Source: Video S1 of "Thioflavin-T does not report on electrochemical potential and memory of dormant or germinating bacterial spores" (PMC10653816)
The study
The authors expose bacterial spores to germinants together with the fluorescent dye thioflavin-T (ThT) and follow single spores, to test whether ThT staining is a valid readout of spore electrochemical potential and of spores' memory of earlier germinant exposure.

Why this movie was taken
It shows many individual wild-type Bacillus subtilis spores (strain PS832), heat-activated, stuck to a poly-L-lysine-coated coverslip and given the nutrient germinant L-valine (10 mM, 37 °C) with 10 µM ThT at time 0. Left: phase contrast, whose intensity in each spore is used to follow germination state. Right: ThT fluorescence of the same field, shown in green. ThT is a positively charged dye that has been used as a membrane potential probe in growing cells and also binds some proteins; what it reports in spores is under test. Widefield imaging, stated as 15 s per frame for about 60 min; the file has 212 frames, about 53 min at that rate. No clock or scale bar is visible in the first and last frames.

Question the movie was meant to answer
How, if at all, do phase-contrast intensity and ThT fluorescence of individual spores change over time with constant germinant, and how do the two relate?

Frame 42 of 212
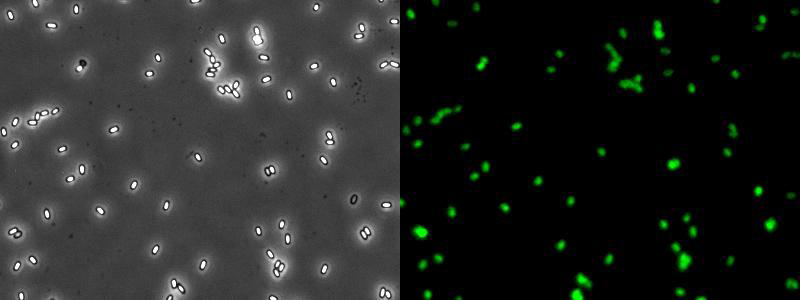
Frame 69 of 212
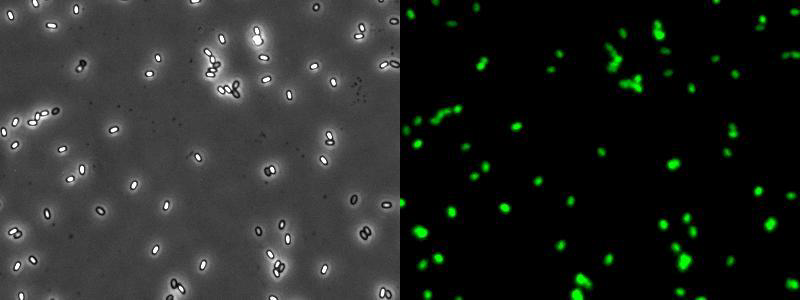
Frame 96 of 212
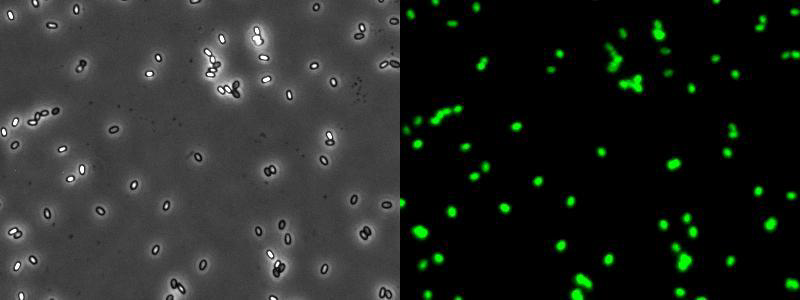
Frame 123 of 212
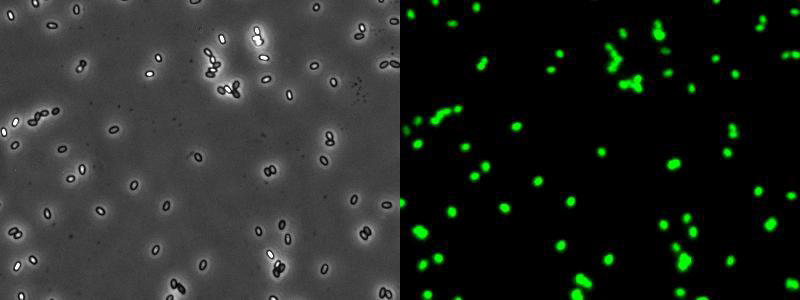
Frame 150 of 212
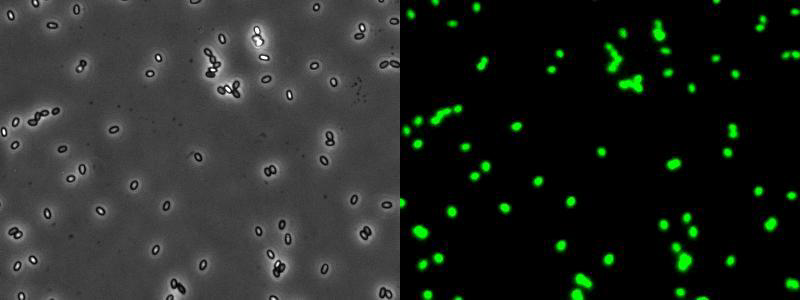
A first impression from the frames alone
An abrupt ThT step in each spore starts before refractility falls and so marks an early stage of germination. Seen: isolated spores that load dye slowly brighten abruptly in ThT while still refractile, then begin to dim in phase roughly one to three minutes later. Known: loss of refractility reports CaDPA release and core hydration, and cortex breakdown largely follows CaDPA release. Inference: bulk hydration and extensive cortex breakdown cannot start the step. Candidates are ion release, a permeability change, newly exposed outer-layer binding sites or a potential change. The step could serve as a single-spore marker of an event between commitment and CaDPA release.

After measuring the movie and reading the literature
Dye step in spores follows first dimming
In one movie, germinating spores take up extra dye in an abrupt step that usually comes at or just after the start of slow dimming and before the steepest dimming, so the step does not mark a hidden event before dimming begins.

A germinating Bacillus spore commits, leaks part of its CaDPA slowly (from T1), releases the rest quickly (from Tlag), then degrades its cortex and swells. The first reader saw a sudden ThT rise in spores that still looked bright and placed it before any loss of refractility.

What could not be tested comes first. The movie carries no CaDPA, ion or potential measurement, its phase panel is clipped at white, and the supplementary plot of this experiment could not be displayed. The coatless movie cannot time the step because its ThT panel is clipped at black. Cause is therefore inference.

The step is real: 36 of 38 isolated objects show it, within about two frames and with ThT unsaturated beforehand. The claimed order is not supported. In 22 clean spores, clipped core pixels dim 3.5 frames after the ThT rise, but unsaturated pixels of the same spores dim about one frame before it. Across 32 spores the unsaturated phase falls first in 26, ties in 4 and follows in 2; the fitted start of the fall comes first in 30 to 32, depending on pixels and fit window. Delaying the phase trace artificially by 4-12 frames shifted the onset accordingly, so a one- to three-minute lead would have been found. Against this, ThT came first by a simple hinge fit in 4 of 22 clean spores, and the fit can be early by about one frame on a one-slope fall.

A narrower statement survives. Ninety per cent of the step precedes the steepest phase fall in 31 of 32 spores, by about 57 s. Whether it precedes the start of rapid fall depends on the method: 14 to 31 of 32 for the midpoint, 6 to 29 of 32 for ninety per cent. I therefore withdraw my stronger wording. The delay after the first decline also lengthens with the slow stage (rho 0.45), so the step is not strictly locked to T1.

The source paper already describes this increase, for this movie, as beginning at Tlag, and plots it. The movie may differ from it only in where Tlag is drawn. The nearest paper opened reports the same behaviour for berberine: immediate surface adsorption, quick uptake at T1, and a stop before Trelease. What is left as new is that order for ThT, in 32 spores of one movie. The finding is largely a published observation, and its 'before refractility falls' impression comes mainly from display clipping.

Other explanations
1. First reader: step precedes any refractility loss. For: cores look bright; ThT first by hinge in 4/22 clean and 6/32 all spores. Against: unsaturated pixels fall first in 26/32, fitted onset first in 30-32/32, and the delay control. About 0.07.
2. Source paper: increase begins at Tlag with ThT entering the core. For: Fig 2B and Fig 4; with the strict window the half-step precedes the second break in only 14-22/32, so an early Tlag call fits the movie. Against: half-maximum-slope criterion puts the half-step first in 27-30/32 and the steepest fall follows 90% of the step in 31/32. About 0.4.
3. Membrane potential change: not tested by this movie; the source paper disputes ThT as a potential reporter. About 0.1.
4. Optical artefact: autofocus and alternated illumination described, little drift. A constant 1-frame offset between panels could erase the first-decline order in some spores but not the 3.8-frame lead on the steepest fall. About 0.05.
5. Coat or core location of the step: undecided; step image minor axis wider by 0.09 +/- 0.05 px, n=11, 8 wider and 3 narrower.
These overlap (2, 3 and the best explanation are not exclusive).

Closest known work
PMC4670213 (opened), nearest: berberine, B. subtilis, L-valine; immediate outer adsorption, quick uptake at T1, ended before Trelease, more at Tlysis, by DIC and Raman. Same pattern with another cationic dye. Left as new: only the same order for ThT, in one movie, from display-clipped phase images.
PMC10653816 (source, opened): same ThT step, attributed to Tlag; does not separate slow from fast loss in the text read.
PMC12772218 (passages read): calls ThT potential readings most likely a coat-binding artefact; no step timing seen.
PMC4336336 (slow CaDPA leakage) and PMC10593254 (Kikuchi 2022): not in the open collection, so not checked.

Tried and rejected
Core-mean phase as readout: 4-10 clipped pixels per spore. My earlier claim that the step is 90% complete before the rapid fall (29/32): withdrawn, 6-29/32 across fits. Earlier claim that the step is timed by T1 rather than Tlag: weakened. Step width, core versus coat: inconclusive. Post-step dip above 20% of the step in 8/32: not pursued. Coatless onset: black-clipped. Two noisy or crowded spores gave unreliable onsets; five doublets or clumps were left out by hand before timing.

